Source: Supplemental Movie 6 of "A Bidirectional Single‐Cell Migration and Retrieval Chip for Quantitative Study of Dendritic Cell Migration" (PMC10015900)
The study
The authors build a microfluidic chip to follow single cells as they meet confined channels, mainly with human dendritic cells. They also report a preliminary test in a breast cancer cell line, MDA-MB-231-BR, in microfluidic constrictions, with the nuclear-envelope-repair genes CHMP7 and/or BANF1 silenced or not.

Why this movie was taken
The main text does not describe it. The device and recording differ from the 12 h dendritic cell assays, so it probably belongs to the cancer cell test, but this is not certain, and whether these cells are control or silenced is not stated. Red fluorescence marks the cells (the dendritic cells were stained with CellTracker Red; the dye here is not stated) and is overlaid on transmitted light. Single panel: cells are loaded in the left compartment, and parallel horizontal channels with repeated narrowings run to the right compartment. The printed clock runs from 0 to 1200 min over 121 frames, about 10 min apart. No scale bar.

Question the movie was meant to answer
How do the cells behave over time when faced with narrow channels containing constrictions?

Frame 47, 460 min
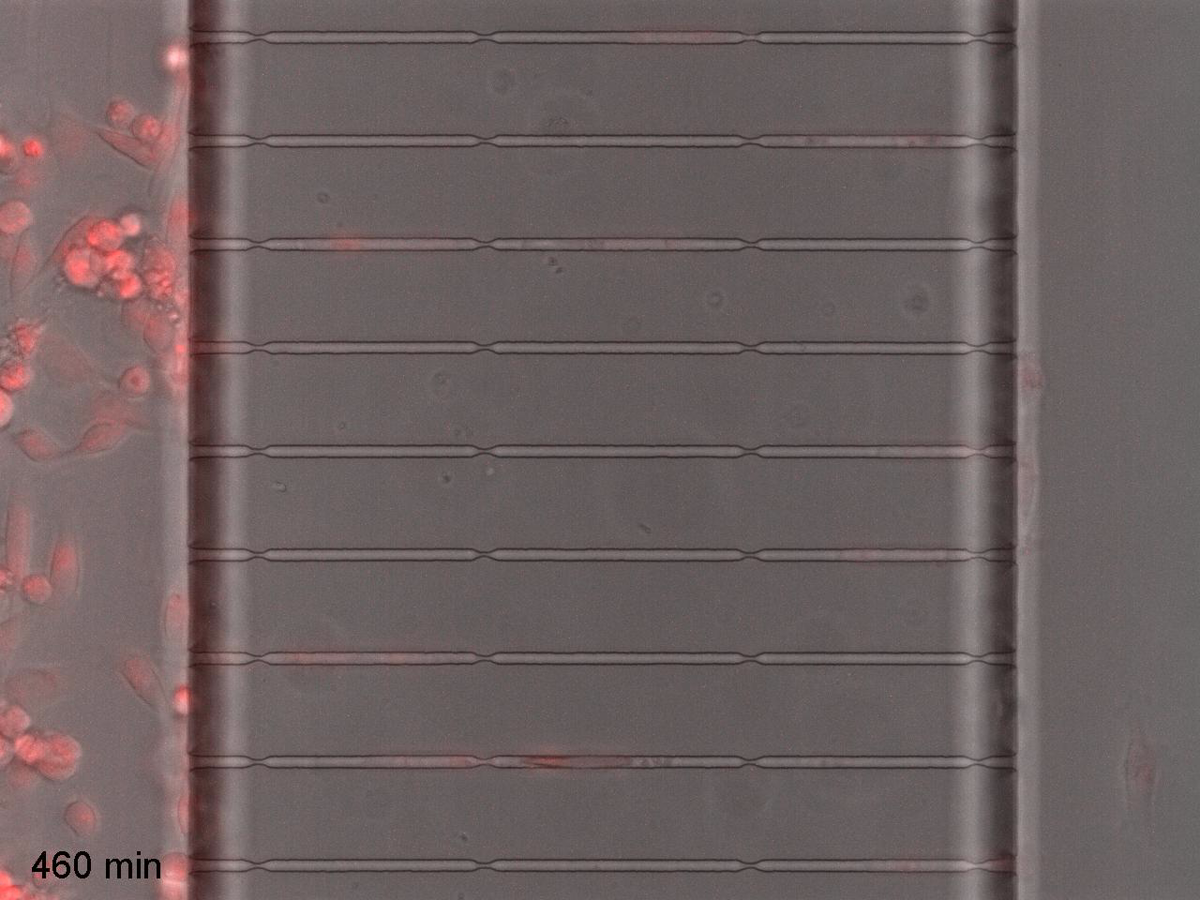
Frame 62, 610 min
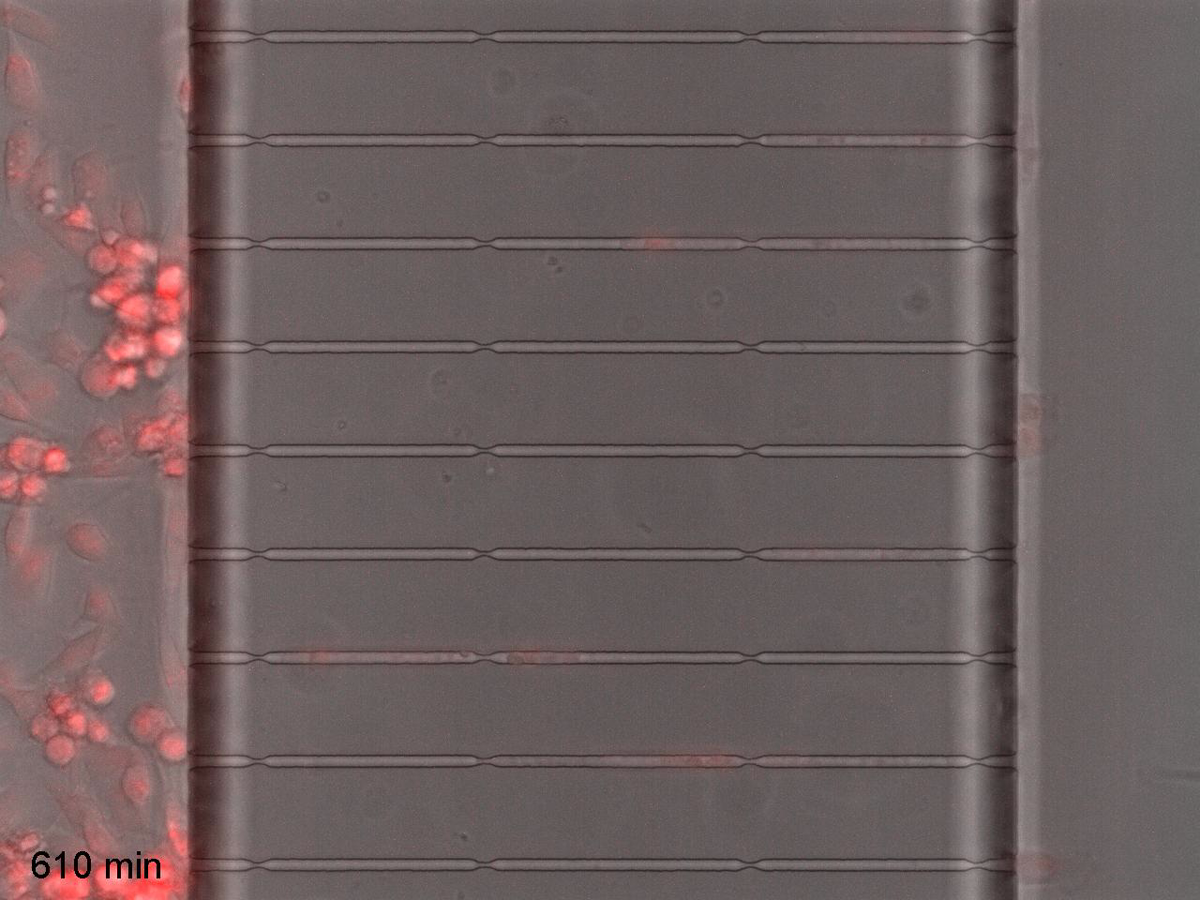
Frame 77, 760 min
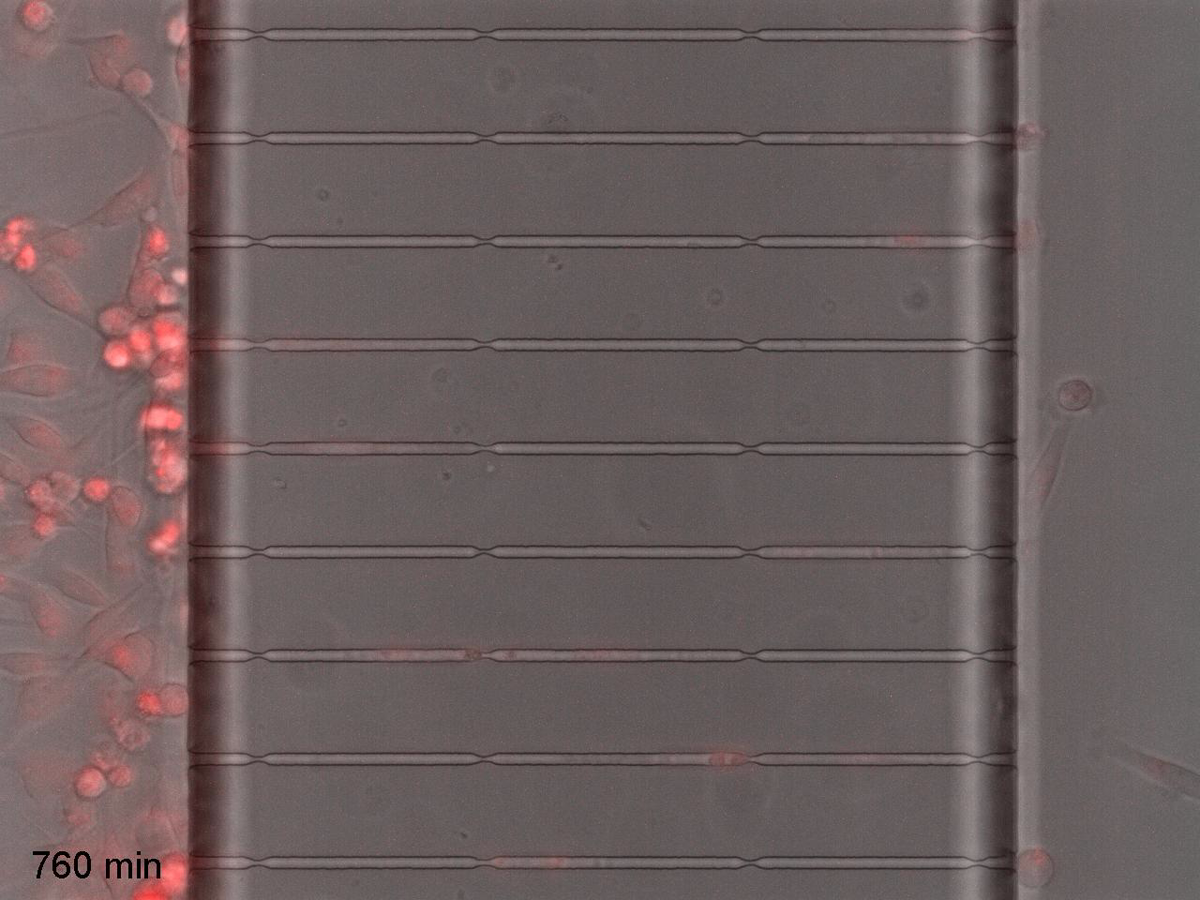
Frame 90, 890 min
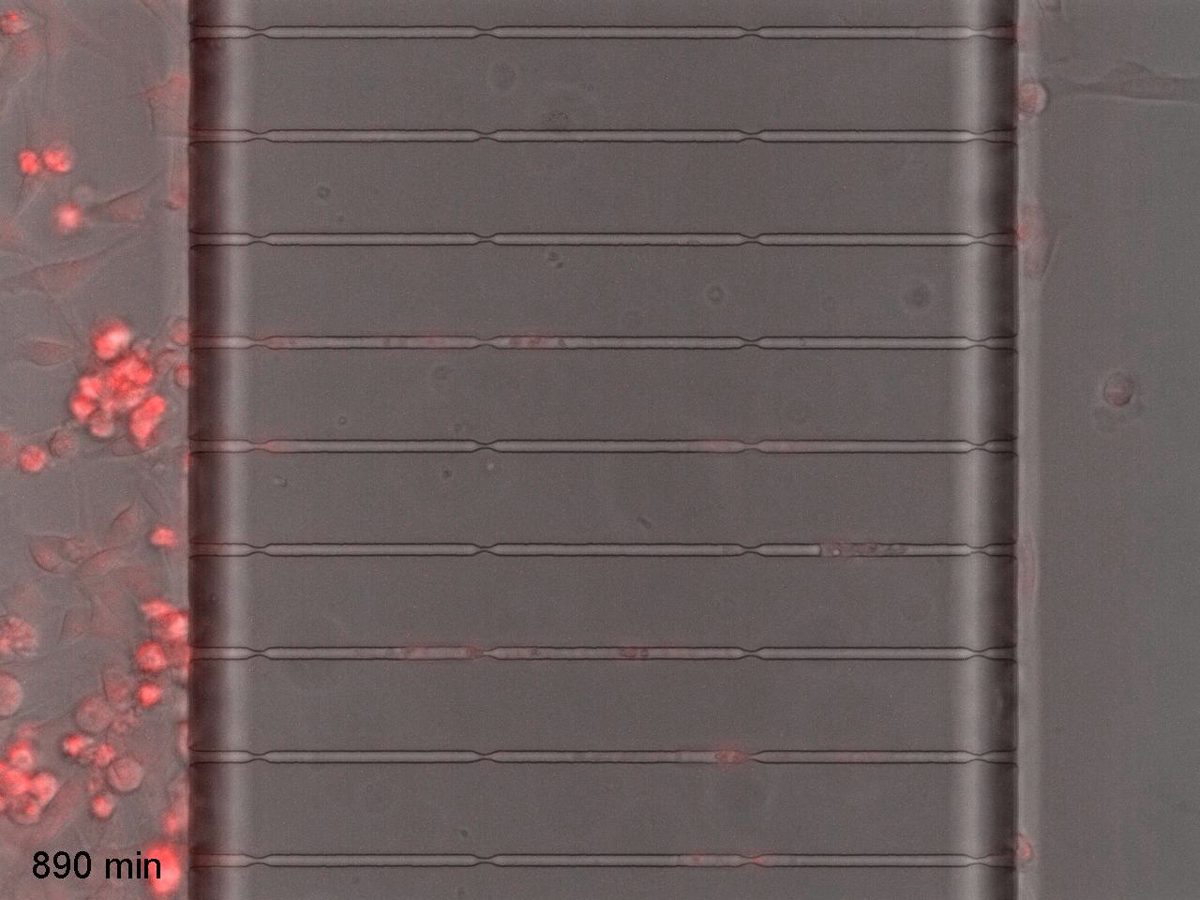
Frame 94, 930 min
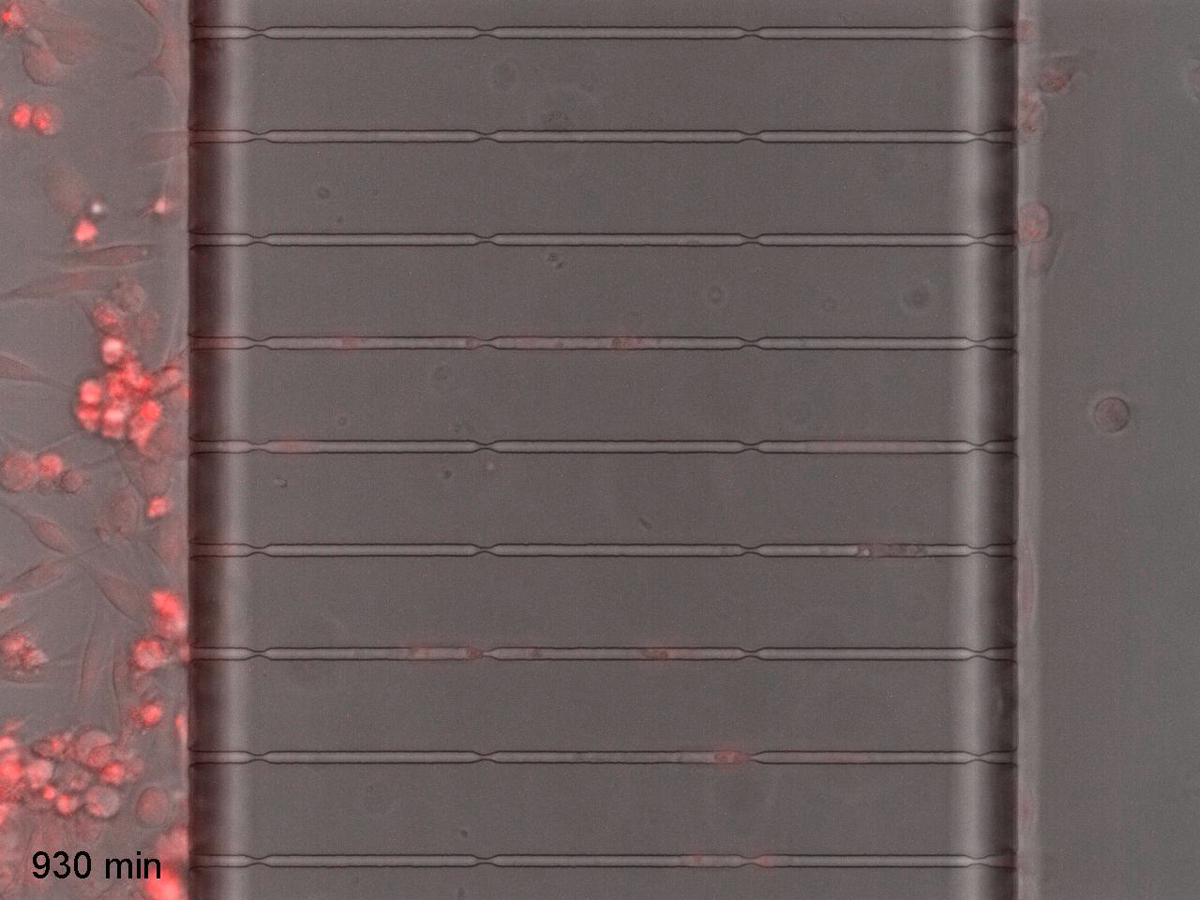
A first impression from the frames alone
Cells that crossed three necks steadily lose speed in the last segment before the exit. Seen: the topmost, two-lobed and second cells moved through the first three necks at roughly the pace they kept between them, then slowed several-fold in the final segment. The two-lobed cell took nearly 5 h there and the second about 13 h, including a backward slide. The lead cell, the wall-hugging cell and one later entrant were delayed much less. If each neck were simply a nuclear barrier, delay should appear at every neck. Delay concentrated near the end suggests something cumulative or position-dependent. Inferred options are a front that loses wall grip as it reaches the open exit, a change in chemical or pressure gradient near the outlet, fatigue or nuclear damage after several squeezes, or a fourth neck that differs slightly. Fast early crossers and slow later ones would also fit a gradient that decays over hours.

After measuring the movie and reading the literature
Cells slow at the last neck and exit
In this one movie, nine of ten cells took longer to pass the last neck, beside the exit, than the equally wide neck before it, and in about two thirds of tracked cells the slowdown began as the leading end got there.

What cannot be tested comes first. In this device the fourth neck always sits next to the exit, and nucleus, adhesions and myosin are unmarked. The movie can show where cells slow, not why.

The slowing itself is real. I traced the rear of ten cells that made the transit and one that did not, in drift-corrected kymographs. Cells kept pace between the first and second segments (median ratio 0.99), then dropped to 0.47 of it in the last (P=0.008); nine of ten were slower and one tied. Passing neck 4 took a median of about 150 min, against about 55-60 min at necks 2 and 3. Nine of ten dwelt longer at neck 4 than at neck 3 and one tied. The result survives dropping a doubtful cell (8 of 9), counting one value per channel (7 of 8), and changing the detection threshold (8 of 10 at the strictest). The necks are equally wide in plan.

The trigger is less uniform. A break fitted to the rear lies within 30 min of front arrival at neck 4 in seven of eleven cells. Four do not fit: the topmost cell slowed almost 3 h earlier, in mid-segment; two broke later by the same threshold; the lead cell hardly broke. A simpler before/after comparison showed a clear drop in only six of eleven. One cell stalled similarly at neck 3, and some other cells stopped at necks 2 or 3.

Clock time does not matter (rho=-0.03), which argues against a decaying gradient. Steady speed over the first two segments argues against gradual wear, though the topmost and two-lobed cells leave room for it.

Two of the reader's examples are unusual. The "second cell" never left: its front let go, its body moved back and it later condensed. The two-lobed cell left abruptly, rounded up and was followed by two bodies, which resembles division.

My preferred cause, at about 45%, is that the leading end loses forward pull at the opening, so the body is drawn through the last neck slowly. A nucleus held at that neck, a lower ceiling, damage, or a chemical profile at the outlet remain possible. Dendritic cells in straight channels mostly did not slow (2 of 15 did), but they are a weak control.

The source paper shows none of this; its exit times concern dendritic cells over whole straight channels. The nearest paper opened reports MDA-MB-231 cells stuck at channel entrances, not exits.

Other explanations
NUCLEUS HELD AT NECK 4, with the exit only removing help (about 20%): for, ch8 stall at neck 3 and stopped cells at necks 2-3 show that necks alone can hold cells; against, necks of equal plan width were usually passed in under an hour. No nuclear marker.

NECK 4 HARDER IN HEIGHT (about 10%): plan width equal; height untested.

CUMULATIVE DAMAGE OR FATIGUE (about 12%): for, delay follows three squeezes, the topmost cell slows before arrival, the two-lobed cell already slowed in the middle segment; against, middle/first ratio 0.99 and a sharp break in 10 of 11.

CHEMICAL OR PRESSURE PROFILE AT THE OUTLET (about 10%): position-locked, so not excluded; the paper's dextran profile steepens by the reservoir (Fig. 1f), in another device; conditions here unstated.

GRADIENT DECAYING OVER HOURS (under 3%): a cell entering near 960 min kept 4.3 px/min for two segments; rho=-0.03.

CELL CYCLE: may lengthen 2 of 11 stalls (two-lobed cell, ch5 first cell); not the general effect. Division is a reading of shape only.

TRACKING ARTEFACT (under 3%): breaks at x=739-899 in 10 of 11, left of the shadow that begins near x=950; threshold changes leave the result standing.

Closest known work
NEAREST OPENED: PMC6324216 (opened, passages): MDA-MB-231 cells in channels down to 3 um; some cells stuck at the ENTRANCE. Same: breast cancer cells held at a channel mouth. Differs: entrance, not last neck or exit; single channels without serial necks. Left as new: longer dwell at the last of four equally wide necks, beside the exit, in 9 of 10 cells.

PMC10015900 (source; opened): T-cex for dendritic cells in straight channels and pooled constriction times (S5); no comparison by neck position.

PMC2806915 (opened, passages): Panc-1 classed as penetrating, invasive (stop or turn inside) or permeative. Differs: no necks, no exit slowing in passages read.

PMC5896979 (opened, passages): nuclear transit at constrictions; no last-neck or exit comparison in passages read.

PMC12675006 (opened, passages): MDA-MB-231 in hydrogel channels; keyword search found no exit delay.

PMC9576788, PMC4262208: abstract openings only. Eight searches of open titles and abstracts cannot exclude a report in full texts or closed papers.

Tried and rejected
Fourth neck narrower in plan: rejected. Decaying gradient: no clock-time relation. Progressive loss over segments: none between the first two. Cell length against dwell: rho=0.44, P=0.20, inconclusive; arrival time against dwell: rho=0.14, P=0.70. "Most cells kink exactly at front arrival" was narrowed to 7 of 11 after a break fit. Dendritic speed-up near the exit: not claimed, shading bias. Scripts failed in checks and were rerun. ch2 dwells may include a preceding cell; results hold without it.

